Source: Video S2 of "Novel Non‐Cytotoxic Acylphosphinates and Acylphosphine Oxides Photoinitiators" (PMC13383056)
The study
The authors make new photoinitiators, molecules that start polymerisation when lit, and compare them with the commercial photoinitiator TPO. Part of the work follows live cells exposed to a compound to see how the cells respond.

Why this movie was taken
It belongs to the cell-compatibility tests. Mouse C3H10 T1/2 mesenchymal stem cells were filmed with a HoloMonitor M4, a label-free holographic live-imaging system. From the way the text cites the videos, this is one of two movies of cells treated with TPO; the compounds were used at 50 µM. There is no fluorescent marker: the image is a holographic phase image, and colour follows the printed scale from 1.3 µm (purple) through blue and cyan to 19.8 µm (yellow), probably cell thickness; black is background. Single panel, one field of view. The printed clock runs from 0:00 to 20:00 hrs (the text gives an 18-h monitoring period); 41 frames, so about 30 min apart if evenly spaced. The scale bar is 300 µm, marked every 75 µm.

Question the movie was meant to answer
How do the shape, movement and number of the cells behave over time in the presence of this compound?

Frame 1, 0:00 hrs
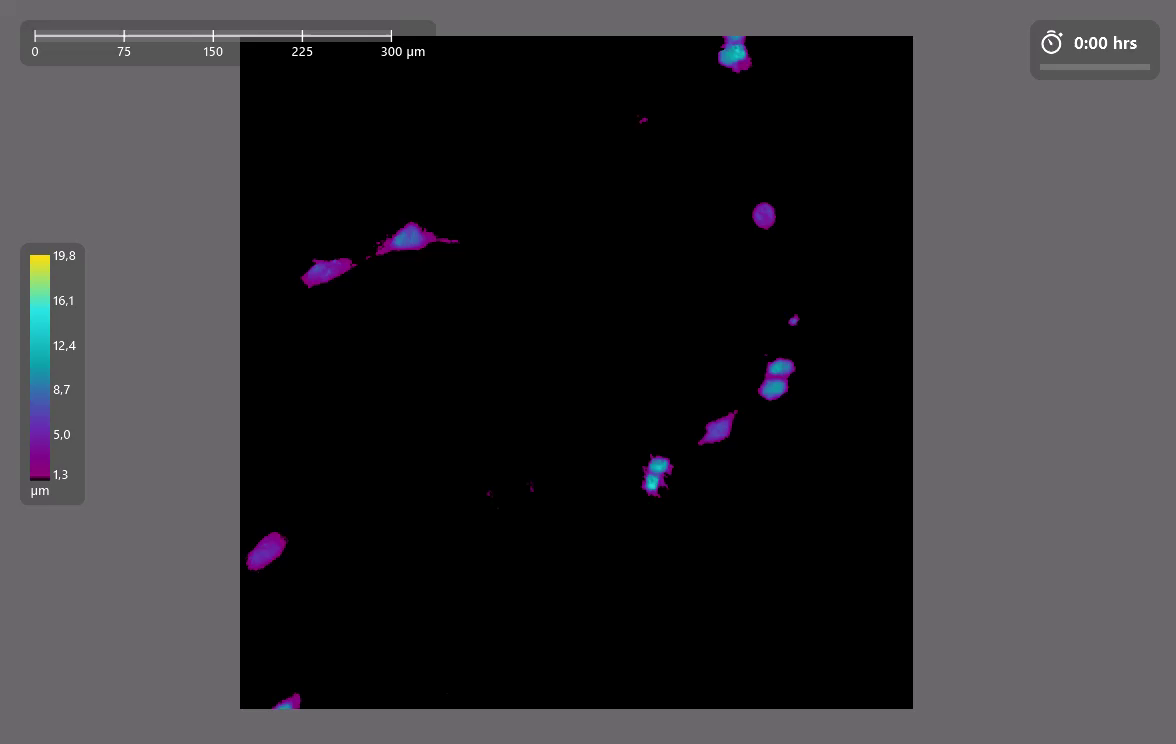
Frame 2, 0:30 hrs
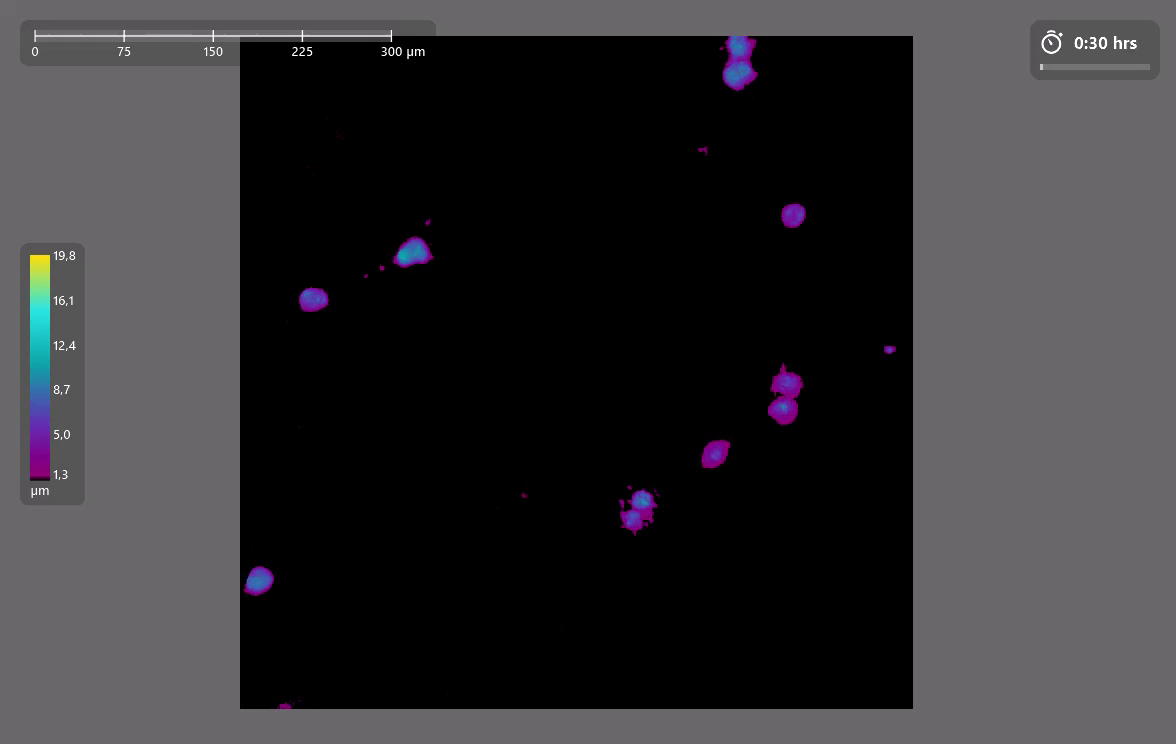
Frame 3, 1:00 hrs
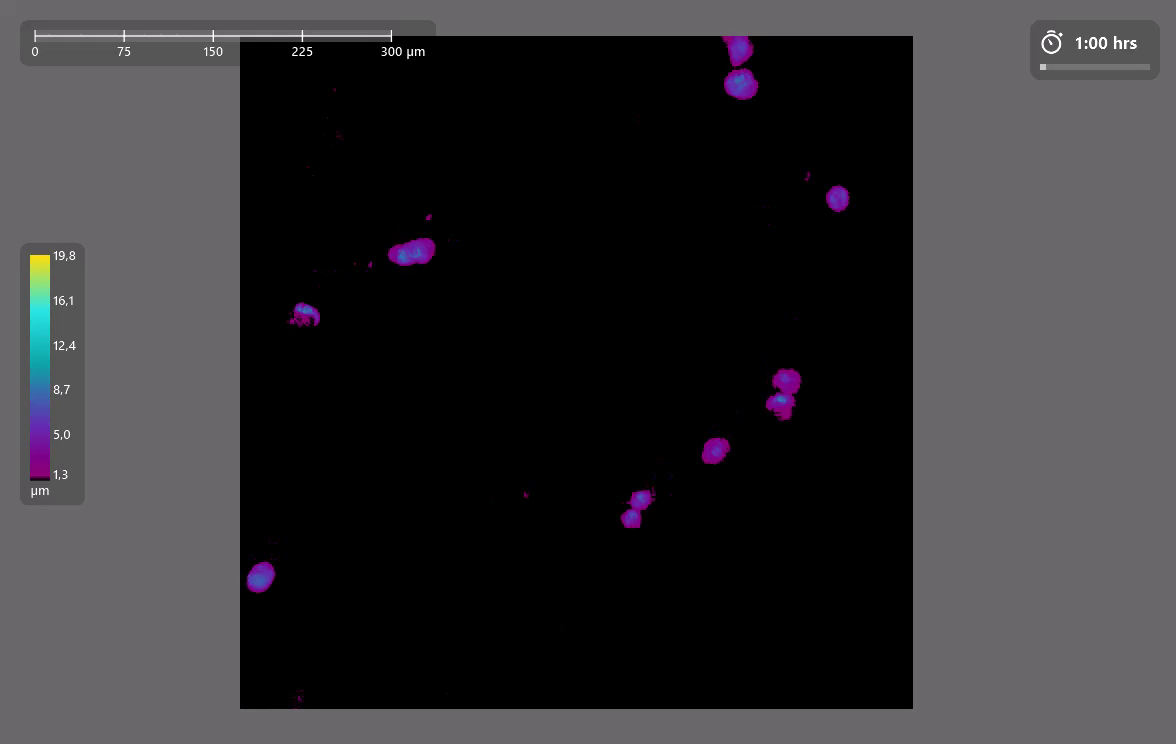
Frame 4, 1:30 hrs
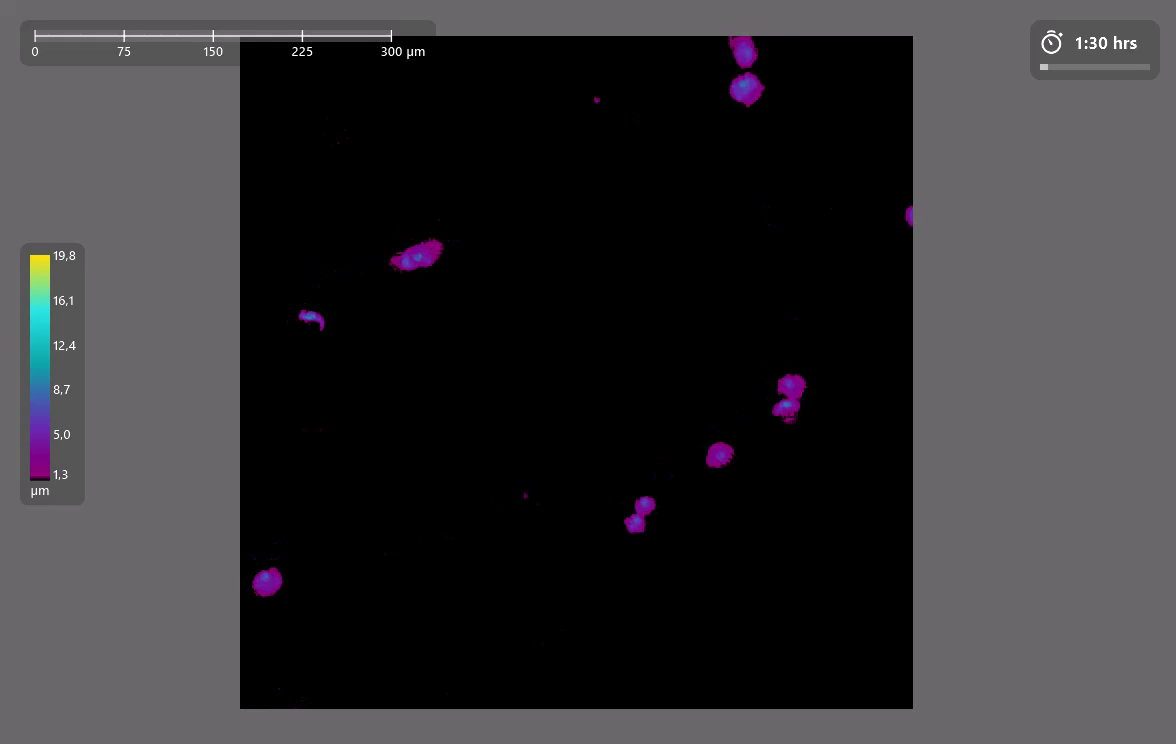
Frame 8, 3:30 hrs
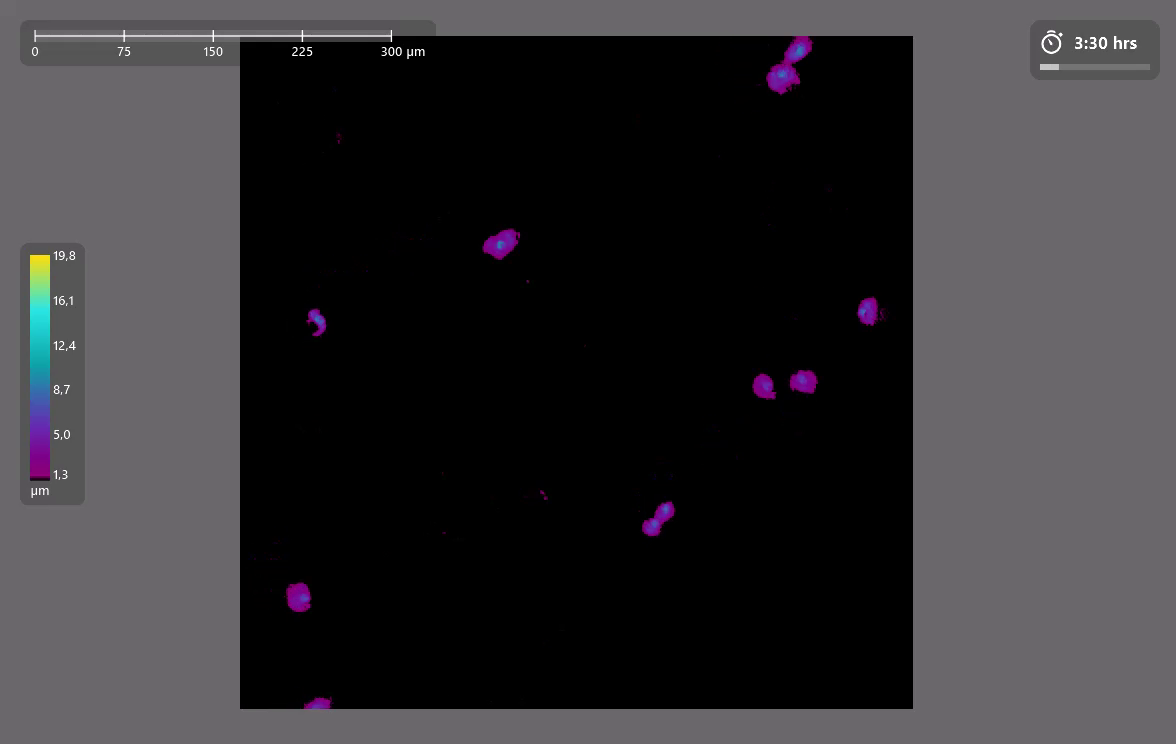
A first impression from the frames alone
Cells lose roughly half their phase signal within about 3 h without swelling or visible ballooning. Frames and notes: summed phase falls about 50–60% below each cell's peak by 3:00, mostly before 1:30, while visible areas mostly stay the same or shrink and no large round blister appears. Established: summed phase tracks dry mass, and lytic death in many cells includes swelling or ballooning, while early apoptosis usually shrinks and blebs with much of the mass still enclosed. Inference: quiet draining with no visible swelling stage resembles detergent-like permeabilisation of the membrane. Swelling lasting less than 30 min could have been missed, and margins under the 1.3 µm display floor hide some signal.

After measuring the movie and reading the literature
Dying cells quickly lose half their mass signal
All six cells or cell pairs measured under the photoinitiator TPO lost about half of their optical mass signal within three hours, mostly in the first ninety minutes, while the claim that no cell balloons is weaker, because a companion movie with no display cut-off shows one of seven cells with a large faint blister.

No permeability dye, caspase marker or vehicle well was filmed, so why these cells die is untested. What can be seen is that cells round up soon after TPO is added and their phase signal, which tracks dry mass, falls. In 6 of 6 cells or pairs (8 cells) fully in view, the summed signal at 3:00 is 49-64% below its peak, with at least 84% of the loss over by 1:30. A floating round cell stays constant over three frames. The 1.3 µm display floor does not create the loss: a worst-case correction leaves 25-49%, and in Video S1, whose scale starts at zero, 90-99% of the remaining signal lies above that floor.

S1, the other TPO movie, repeats the loss at 35-50% in most cells. One large spread cell falls only relative to its rounded state, not relative to 0:00, because spread cells read low. The two TMO-DOPO movies show no comparable field-wide fall, although 2 of 12 tracked S4 cells drop to 0.76 and 0.65 of peak.

'No swelling or ballooning' is less secure. In the main movie 0 of 8 cells shows a blister, and areas end at or below their start, but both pairs widen 22-27% in the first half hour. In S1, 1 of 7 cells carries a large faint lobe from 1:30 to 3:00, at about 1 µm, of which the main movie's floor would hide a large part; 2 of 7 gain small lobes; 4 of 7 are unclear or negative. The large lobe is cut by the image edge and appears after the loss has begun. One main-movie cell becomes a crescent, but never exceeds its earlier outline, so it does not show ballooning. Swelling is thus neither absent nor general.

I favour early membrane failure of lytic type, about 55%. Published phase imaging of lytic death shows blebs, swelling, low density and steep mass loss. A quiet leak without swelling (25%) or rapid apoptosis with secondary necrosis (17%) remains open; an earlier paper on the same cells, instrument and compound calls the cells apoptotic.

The source paper reports rounding, detachment, lost motility and flat counts, and pools area against thickness in Fig. 7; Fig. S42 could be read only as a caption. It does not report mass loss over time. Mass loss at death is well known, so only its time course under TPO is left as new.

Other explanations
1. Quiet permeabilisation without a swelling stage (first reader). FOR: no clear blister in most cells (4 of 7 in S1; 8 of 8 in the main movie, with floor), final areas shrink, the crescent stays within its old outline. AGAINST: 1 of 7 S1 cells has a large lobe and 2 of 7 small ones; 2 of 2 pairs widen. 'Detergent-like' has no direct test. About 25%.
2. Rapid apoptosis with secondary necrosis. FOR: rounding, shrinkage, fragments around the left pair at 0:30; the same laboratory's earlier paper calls TPO-treated C3H10 T1/2 cells apoptotic, in the text I read from morphology and confluence only. AGAINST: at least 84% of the loss is over by 1:30 and no prolonged dense blebbing stage is seen at 30-min sampling. About 17%.
3. Display, focus, drift or phase-reconstruction artefact. FOR: spread cells read too low and compact cells saturate in S1, so percentages are uncertain. AGAINST: floating cell constant, zero-floor movie agrees, TMO-DOPO movies lack the field-wide fall. About 3% as the whole explanation.

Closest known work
NEAREST FOR THE SIGNAL: PMC6994697 (opened), quantitative phase imaging of apoptosis and lytic death checked with propidium iodide and caspase signals. Same: steep dry-mass fall at death; lytic cells with blebs, swelling and low density. Differs: prostate cancer lines, other drugs, 3-min frames.
NEAREST FOR THE SYSTEM: PMC12036817 (opened), C3H10 T1/2 cells, HoloMonitor M4 and TPO; flat count, falling confluence, slowed migration, and 'apoptosis' from morphology. Differs: no mass loss or blisters in the text I read; its figure was not viewed.
PMC9047449 (opened): necrotic cells lose optical volume and central phase while area increases.
PMC13665242 (opened): review of TPO toxicity at 1-50 µM, no ROS rise in two studies; no membrane-rupture or mass-loss result in the passages read.
PMC3269420 (found, a check, not opened): early death detection by digital holography in neurons.
LEFT AS NEW: only the time course of mass-signal loss under TPO in these cells.

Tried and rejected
Display floor as the cause of the loss: rejected. Drift or gain: not supported, floating cell constant over three frames. The main-movie crescent as a hidden balloon larger than the cell: rejected, the outline never exceeds the earlier disc. Ballooning as a general stage: rejected, 1 of 7 large and 2 of 7 small lobes in S1. The lobe measure is unspecific at 0:00, when thin spread margins also score, and is confounded by a fringe ring for one cell. Whole-field totals in a check include static scale-bar text. Checks count one cell of the right pair at 3:00; a check was used. S4 cells fluctuate as margins cross the floor. No paper on mass loss under TPO found.

